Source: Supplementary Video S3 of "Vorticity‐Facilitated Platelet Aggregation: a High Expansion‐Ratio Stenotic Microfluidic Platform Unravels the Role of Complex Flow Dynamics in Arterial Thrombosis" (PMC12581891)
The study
The authors perfuse healthy-donor human whole blood through vWF-coated PDMS microchannels with a narrowed region (stenosis), varying the angle β of the face where the channel widens again, to study how complex flow, including vorticity (local fluid rotation), relates to platelet aggregation.

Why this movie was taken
It compares input shear rates in one geometry, β = 150°. It opens with a title card, then shows three DIC panels side by side: γ0 = 1,000 (left), 2,000 (middle) and 5,000 s-1 (right). There is no fluorescent marker. The channel is 200 µm wide, narrowing to 40 µm; the contraction face is at 30°. Judging by this geometry, flow probably runs right to left (not stated). Perfusion lasts 300 s; the clock, apparently min:s, reads 04:57 in the last frame. Scale bar length is not stated for the movie (50 µm in the matching figure).

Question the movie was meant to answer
Does input shear rate affect platelet aggregation in this geometry, and if so where, when and how much?

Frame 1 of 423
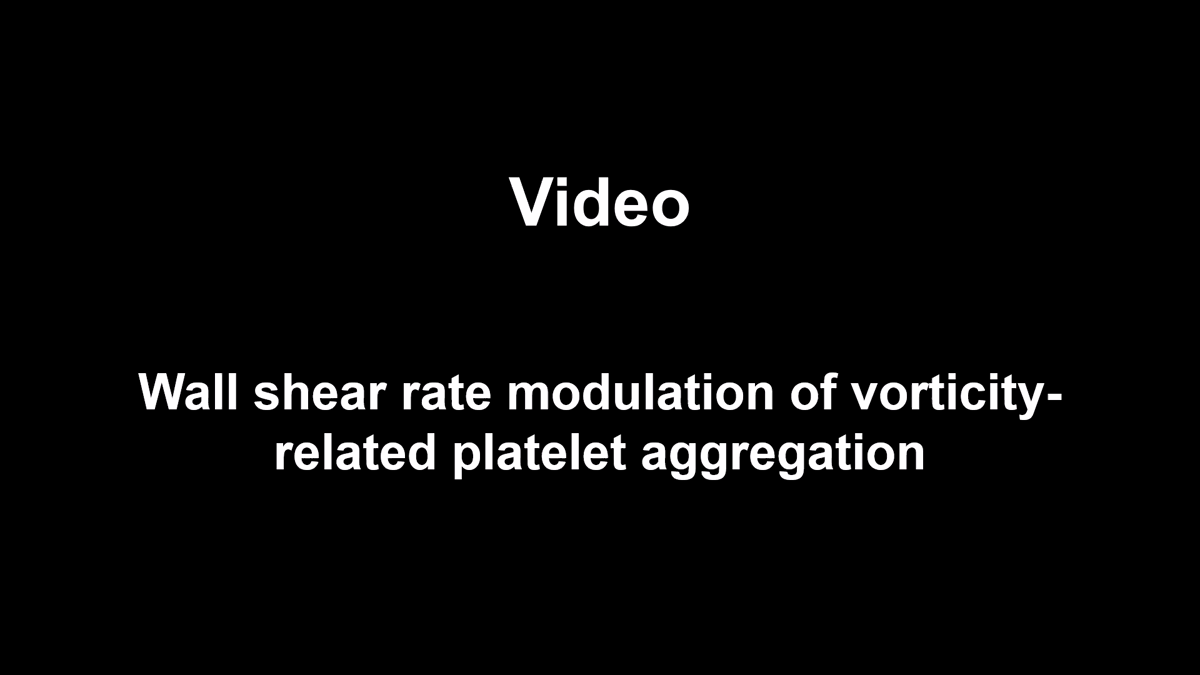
The system is human whole blood flowing over immobilised von Willebrand factor (vWF) through a channel that narrows from 200 to 40 µm and then widens again. Red cells crowd the core of such flows and push platelets toward the wall, where platelet GPIbα can catch the A1 domain of vWF. In other work, these bonds form and break fast enough to let platelets roll and tether even at high shear, and elongational or very high shear stretches vWF and exposes more A1. Pulling on the GPIbα–vWF bond then signals integrin αIIbβ3 to bind vWF and fibrinogen, which steadies the clump; in a related stenosis assay, blocking ADP, thromboxane and thrombin together shrank thrombi by only about 20%, so soluble agonists are secondary there (PMC11494109).

The stenosis makes platelets accelerate, pass through a brief shear peak, and decelerate at the expansion, where local fluid rotation may lengthen their stay near the wall. The experiment keeps the geometry at β = 150° and varies input shear from 1,000 to 5,000 s⁻¹. Faster flow could promote vWF-dependent capture and rotation, but it also raises the drag that strips platelets away, so the outcome is not obvious.

No blood is visible yet: this frame is only the title card, which names vorticity-related aggregation as the subject, so the starting state of the platelets cannot be judged.

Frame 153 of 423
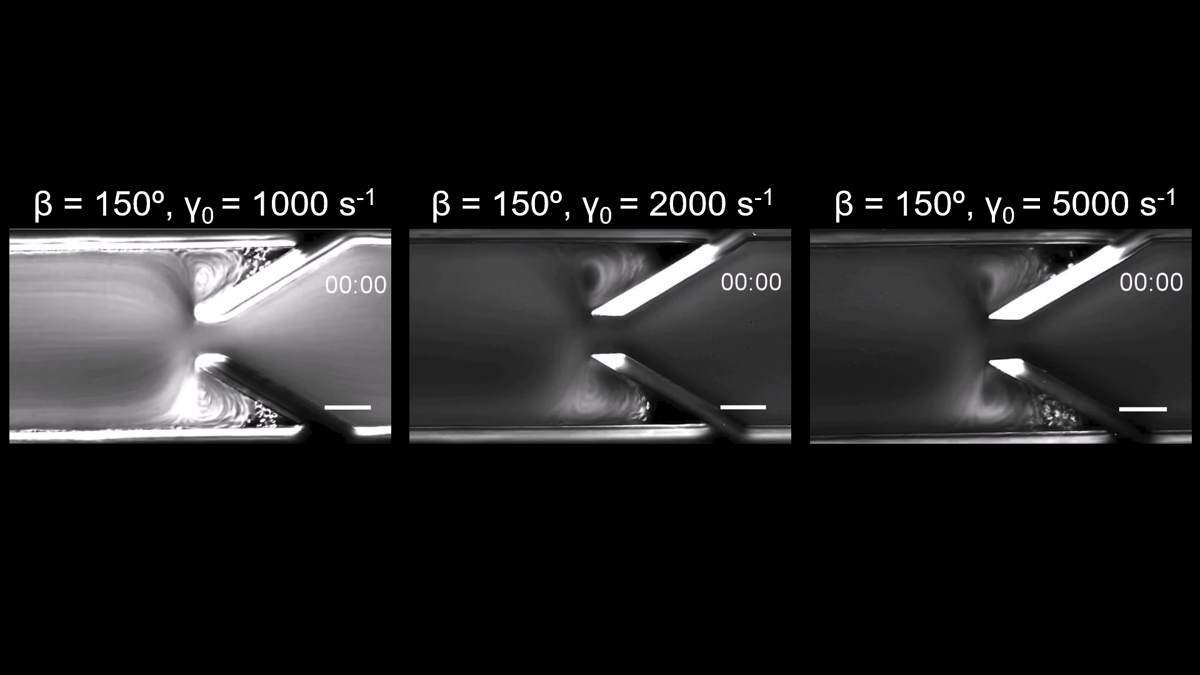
At the start of perfusion (00:00), blood already recirculates behind the stenosis at all three input shear rates. Blood cells leaving the throat pass into the wide channel, while others circle in the two sheltered pockets behind the lips, where their motion blurs into closed, curved streaks. This placement fits the presumed right-to-left flow. Deeper in the pockets, individual rounded cells, probably red cells by size, are sharp enough to resolve, so they move slowly; the sparse, dark space around them is probably cell-poor plasma.

Platelets passing the lip would thus meet a brief shear peak beside a slow eddy, which could return them, and any ADP or thromboxane they release, to the vWF-coated wall. No aggregate is evident yet, though single tethered platelets could escape detection here. The bright lips are the PDMS edges and serve as the baseline. Since eddies exist even at 1,000 s⁻¹, any later difference would reflect their strength or the local shear, not simply their presence.

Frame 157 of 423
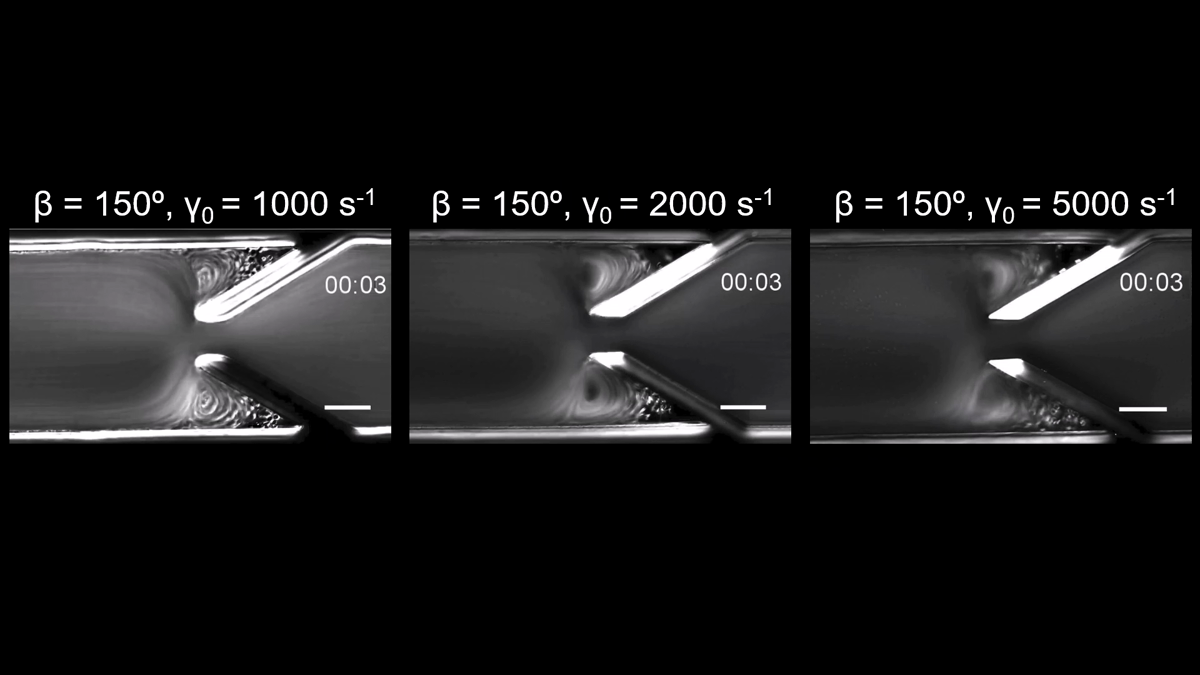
Blood keeps circulating in the pockets behind the stenosis at all three shear rates, and red cells are now spreading into the slow fluid of the corners. The change is clearest at 2,000 s⁻¹, where the resolvable cells in one pocket extend from the edge of the eddy toward the corner over three seconds, and a few appear in the opposite corner. This supports the earlier reading that the dark corners held cell-poor plasma. Cells probably leak outward from the eddy, so platelets and their agonists could reach the same sheltered wall.

At 5,000 s⁻¹ a few bright spots stay on the downstream face of one lip while nearby cells shift; they may be adherent cells, but DIC cannot identify them as platelets. The throat and lip tips show no growing mass, so no aggregation is evident yet. The sudden dimming at 1,000 s⁻¹ spans the panel and probably reflects illumination, not fewer cells.

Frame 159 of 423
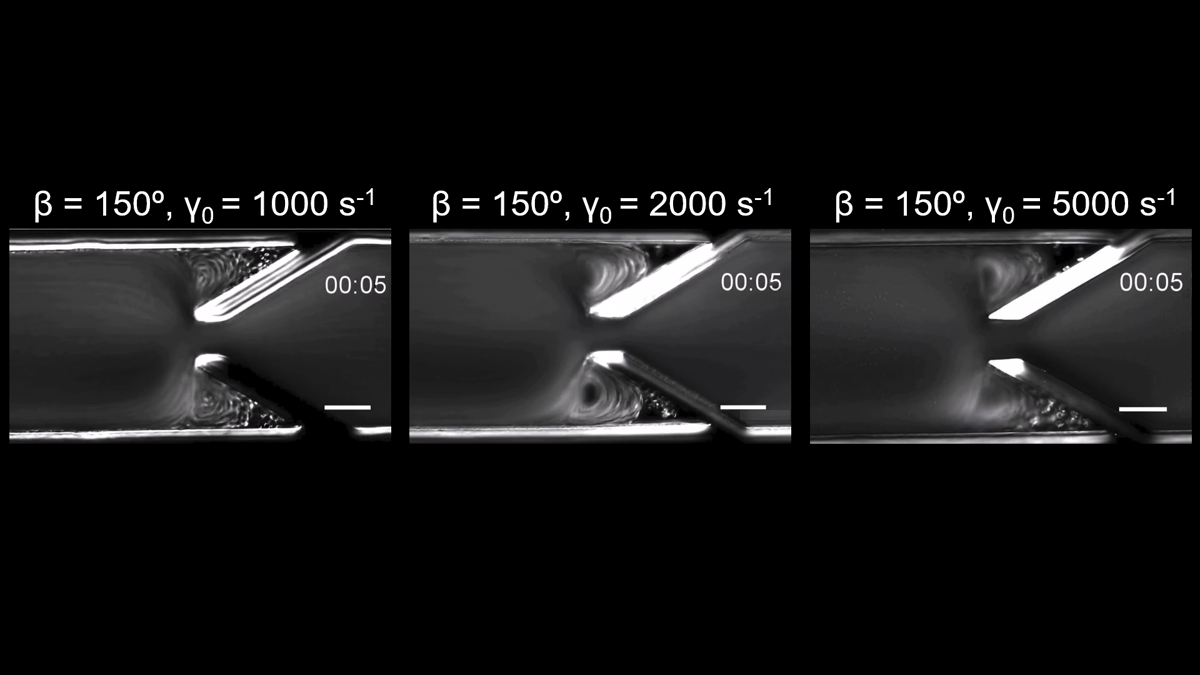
Blood keeps circulating in the sheltered pockets at all three shear rates, and cells appear to pass in and out of the slow corners rather than fill them. At 2,000 s⁻¹, the red cells that had reached into one corner have thinned to a small group beside the lip two seconds later, and the opposite corner is nearly empty again. This corrects my earlier reading of progressive spreading: the eddy edge probably fluctuates, exchanging cells with the corner plasma. That exchange could still bring platelets and agonists to the sheltered wall, but intermittently.

At 5,000 s⁻¹, the small bright spots on the downstream face of one lip hold their place while neighbouring cells shift, which strengthens the case for adhesion, although they have not clearly grown and could be fixed wall features. No aggregate is evident at the lip tips or in the throat. The 1,000 s⁻¹ panel dims throughout while its eddies persist, so this is probably not a loss of cells.

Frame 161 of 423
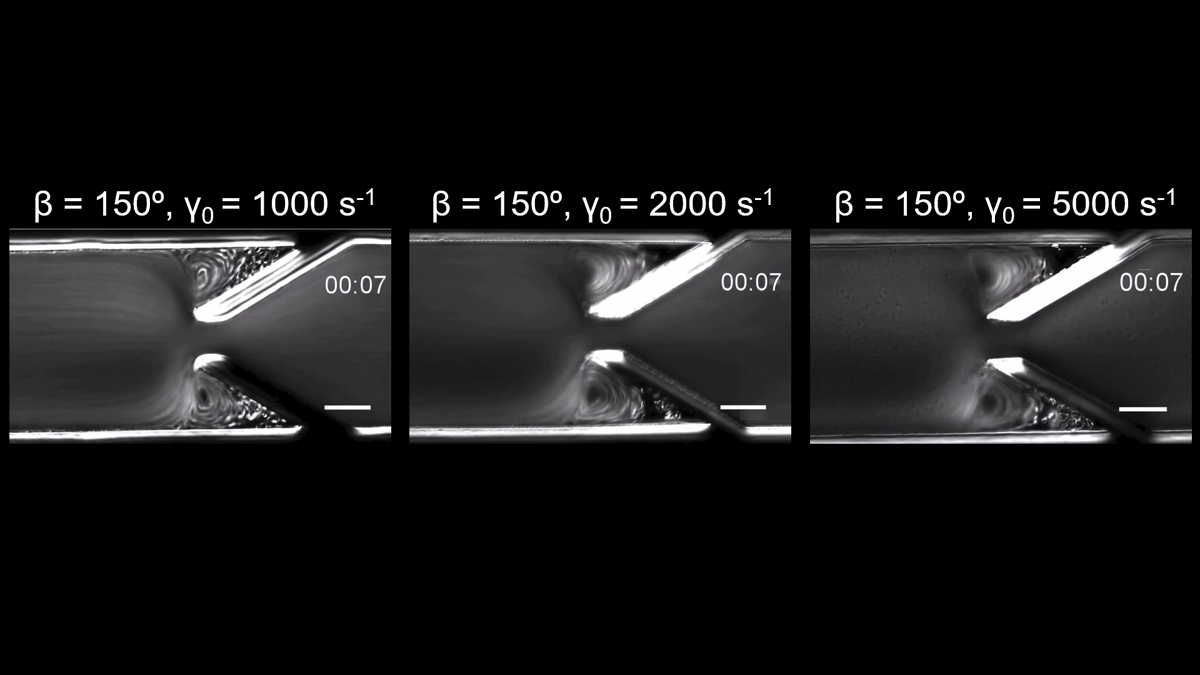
Small cells are probably beginning to attach to the vWF-coated floor or roof of the channel at 5,000 s⁻¹. Faint specks, sparse since the start, become much easier to see from 00:05 to 00:07, and they lie on both sides of the stenosis rather than only downstream of it. Their size and scatter would suit single platelets tethered by GPIbα to vWF, before αIIbβ3 links them into clumps. No comparable field is evident at the lower shear rates. However, the specks turn from bright to dark within a second, so the focus has moved across that surface, and only growth or increasing number would confirm adhesion.

A few bright grains also appear by 00:07 at one lip tip at 5,000 s⁻¹, just where blood leaves the throat. They may be the first platelets captured there, although the same focus change could have revealed them.

At 1,000 s⁻¹, red cells occupy more of both slow corners, and the panel's brightness recovers, which supports illumination as the cause of the earlier dimming. At 2,000 s⁻¹, the small group beside the lip persists and the opposite corner remains nearly empty, so exchange is uneven. The eddies continue at every shear rate.

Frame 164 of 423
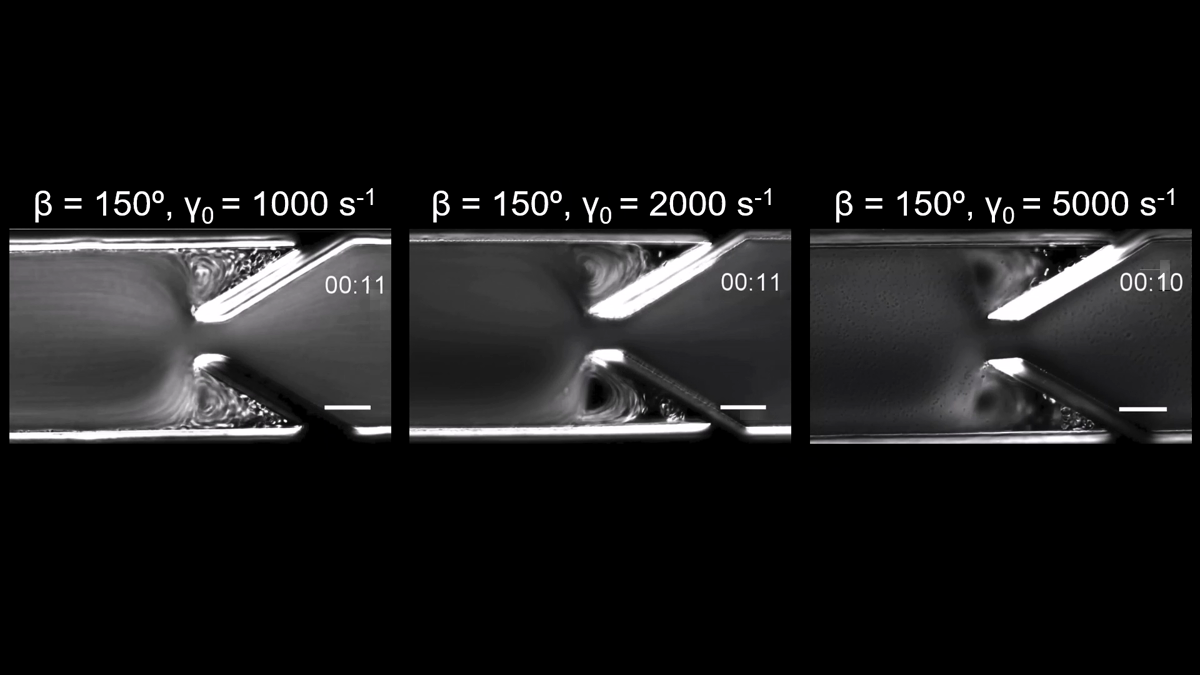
Platelets are probably gathering at one lip tip at 5,000 s⁻¹. The few grains seen there at 00:07 are a denser, coarser group by 00:10, sitting where the fast stream leaves the wall, and they hold that position beside the turning eddy. This is the place where stretched vWF could catch platelets by GPIbα just before the flow slows.

The specks on the floor or roof are also denser, on both sides of the stenosis and close to one lip, which fits platelets held singly on vWF. However, the eddies blur and the corner red cells change to ring-like outlines at the same moment, so the focus has shifted again, and neither the rise in number nor the speck pattern's apparent stillness can be credited to adhesion alone.

At 1,000 s⁻¹, a tiny bright projection appears at one lip tip and is still there a second later. It could be a first tethered platelet or small cluster where flow leaves the throat, but it is too small to call an aggregate. The eddies persist at all three rates, and their cores lighten and darken at 1,000 and 2,000 s⁻¹, probably reflecting fluctuating cell content rather than lasting depletion.

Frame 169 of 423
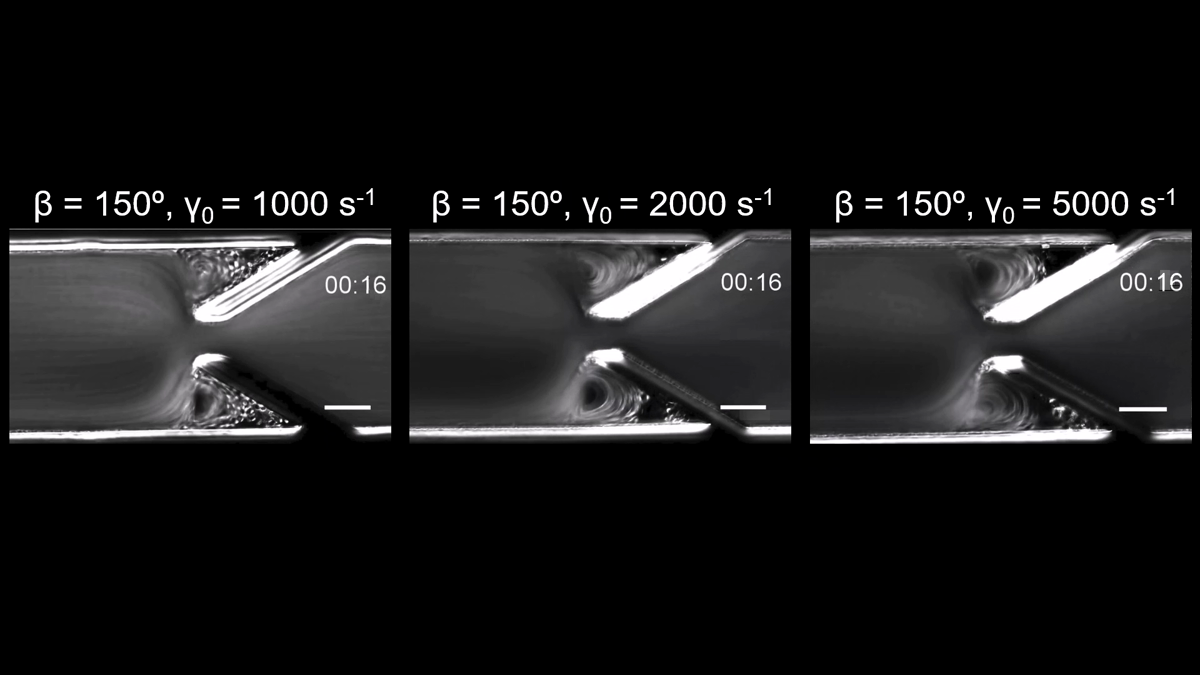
Platelets are probably starting to aggregate at the lip tips at 5,000 s⁻¹, where blood leaves the throat and separates from the wall. The grains at the downstream corner of one lip have become a coarse cluster by 00:13–00:16, holding its place as blood streams past. It stays visible through the focus change, so focus alone does not explain it. A smaller cluster at the opposite tip becomes clear only as focus shifts, so its start time is uncertain.

This is where the shear peak ends and the eddy begins. Stretched vWF could capture platelets through GPIbα, and slower flow just beyond could give αIIbβ3 time to lock them together. In another stenosis channel, aggregates likewise began right at the tip of the contraction (PMC3806794).

The scattered specks vanish when focus leaves their plane, so they lie on the floor or roof, but whether they are platelets remains open. At 1,000 and 2,000 s⁻¹ the eddies persist without comparable clusters.

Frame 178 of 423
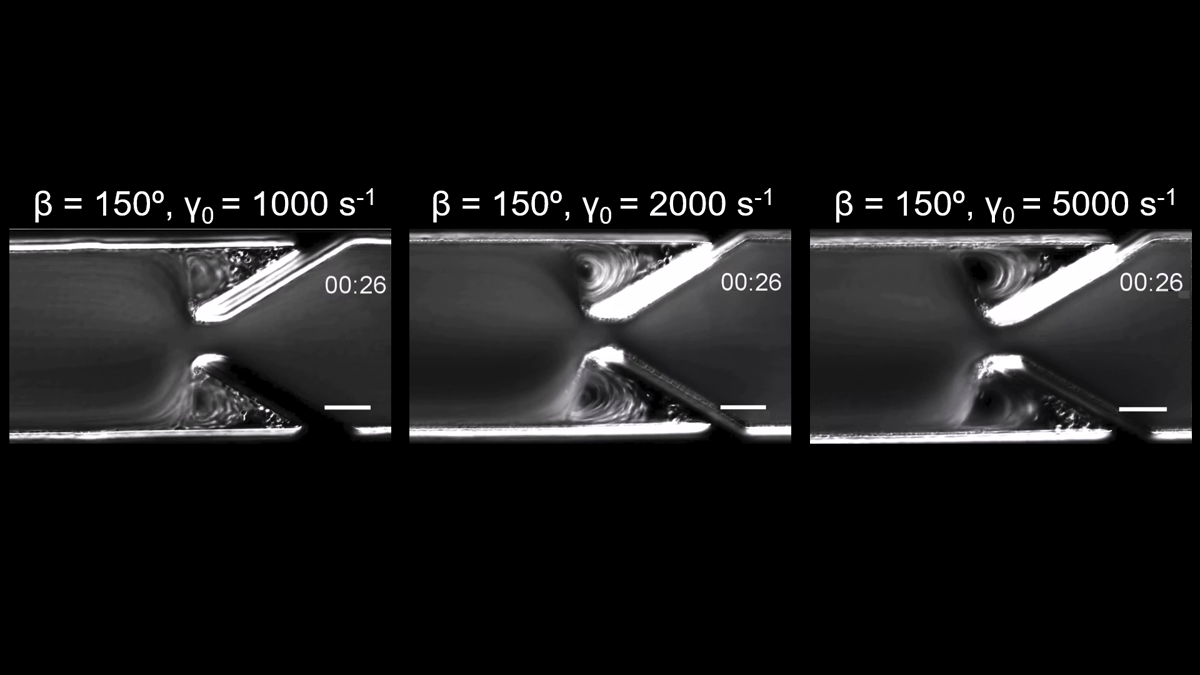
Platelets are probably now collecting at the lips at the lower shear rates too, not only at 5,000 s⁻¹. At 1,000 s⁻¹, fine grainy material appears on the downstream corner of both lips, is clear at one of them by about 00:23, and stays there to 00:26 while the eddies beside it keep turning. This makes the tiny projection seen earlier more likely to be adherent platelets.

At 2,000 s⁻¹ the material lies partly inside the throat. A rough bump rises on one lip's throat-facing surface by 00:20 and is larger by 00:26, fine grains hold at both tips, and the opposite lip's throat face becomes finely serrated. Here the wall shear is highest, so stretched vWF could catch platelets through GPIbα, but drag is also greatest.

At 5,000 s⁻¹ both clusters persist and look bulkier, their ragged edges facing the eddies, and the throat-facing edge of one lip also thickens. The shared location suggests that the end of the throat, where the shear peak gives way to separated flow, sets where platelets catch on vWF, while input shear may set how fast they accumulate. The dark eddy cores come and go, so they do not show lasting cell loss.

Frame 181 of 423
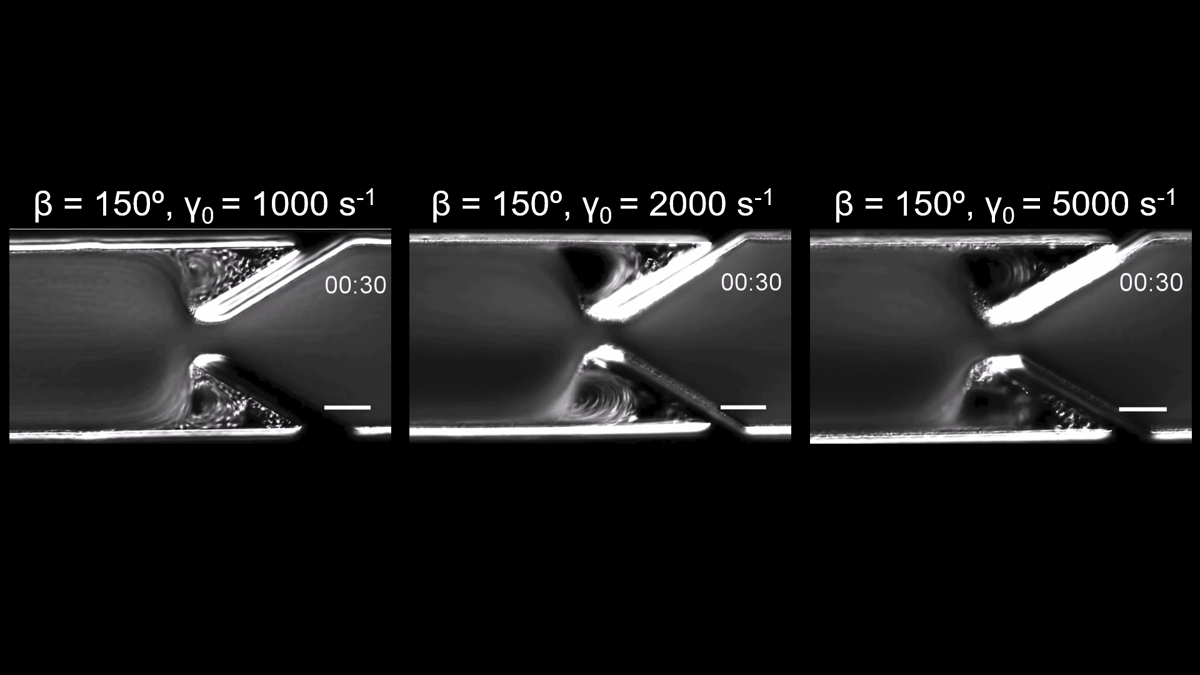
Platelets at 2,000 s⁻¹ are now probably aggregating on the throat side of one lip as well as at the tips. From 00:27 to 00:30 the rough bump on that lip's throat-facing surface rises further into the stream, slightly narrowing the throat, while coarse grains sit at its downstream corner against the edge of the eddy. Finer grains hold their place at the opposite tip. Blood sweeps past without carrying the bump off, so its cells are attached, probably by GPIbα–vWF bonds now reinforced by αIIbβ3, although DIC cannot show which bonds hold. A mass in the fastest flow carries the heaviest load.

At 5,000 s⁻¹ the clusters cover more of both lips' downstream corners, though focus flicker makes growth over four seconds hard to measure. At 1,000 s⁻¹ the fine tip material changes little. This suggests that higher input shear speeds accumulation at the lips.

One eddy core at 2,000 s⁻¹ empties of visible cells by 00:30 while the tip material beside it persists, so attachment does not follow the eddy's momentary cell content.

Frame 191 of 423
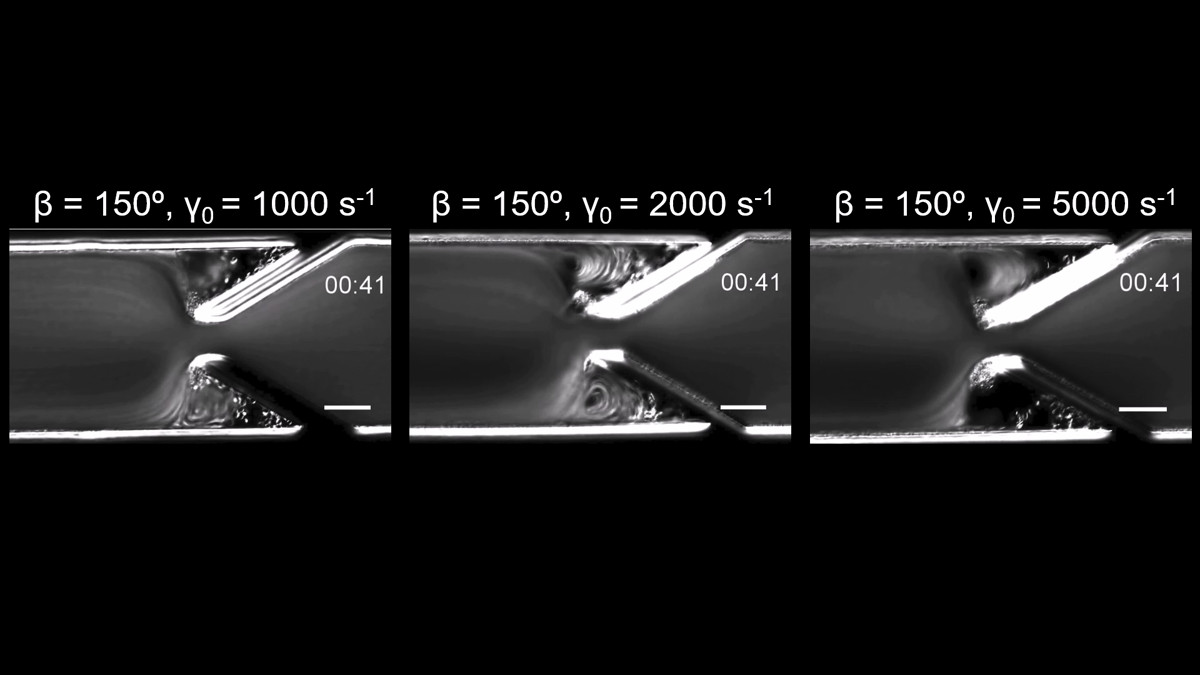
Platelet aggregates at 2,000 s⁻¹ now appear to slide along the lips and tear off. The bump on one lip's throat-facing surface creeps downstream from 00:32 to 00:35, having narrowed the throat by roughly a fifth at most. It curls over the downstream corner at 00:36, and by 00:38 the whole mass is gone, leaving a straight, smooth lip beside a refilled eddy. Drag has thus probably exceeded the hold of its GPIbα and αIIbβ3 bonds. Only a small piece shows there at 00:41.

The opposite lip behaves alike but keeps its load. The serrated layer on its throat face bulges at 00:39, the face is smooth by 00:40, and a coarse cluster now sits at that tip. The layer has probably been pushed to the corner and held there, which explains a cluster too abrupt for platelet-by-platelet growth. In other work, platelet clumps held by vWF roll along coated walls at high shear (PMC7488753).

At 5,000 s⁻¹ the large cluster persists beside a pocket nearly empty of cells. At 1,000 s⁻¹ the tip material becomes a small granular patch on both lips by 00:40. Net aggregate size thus probably reflects capture, movement and loss, not accumulation speed alone.

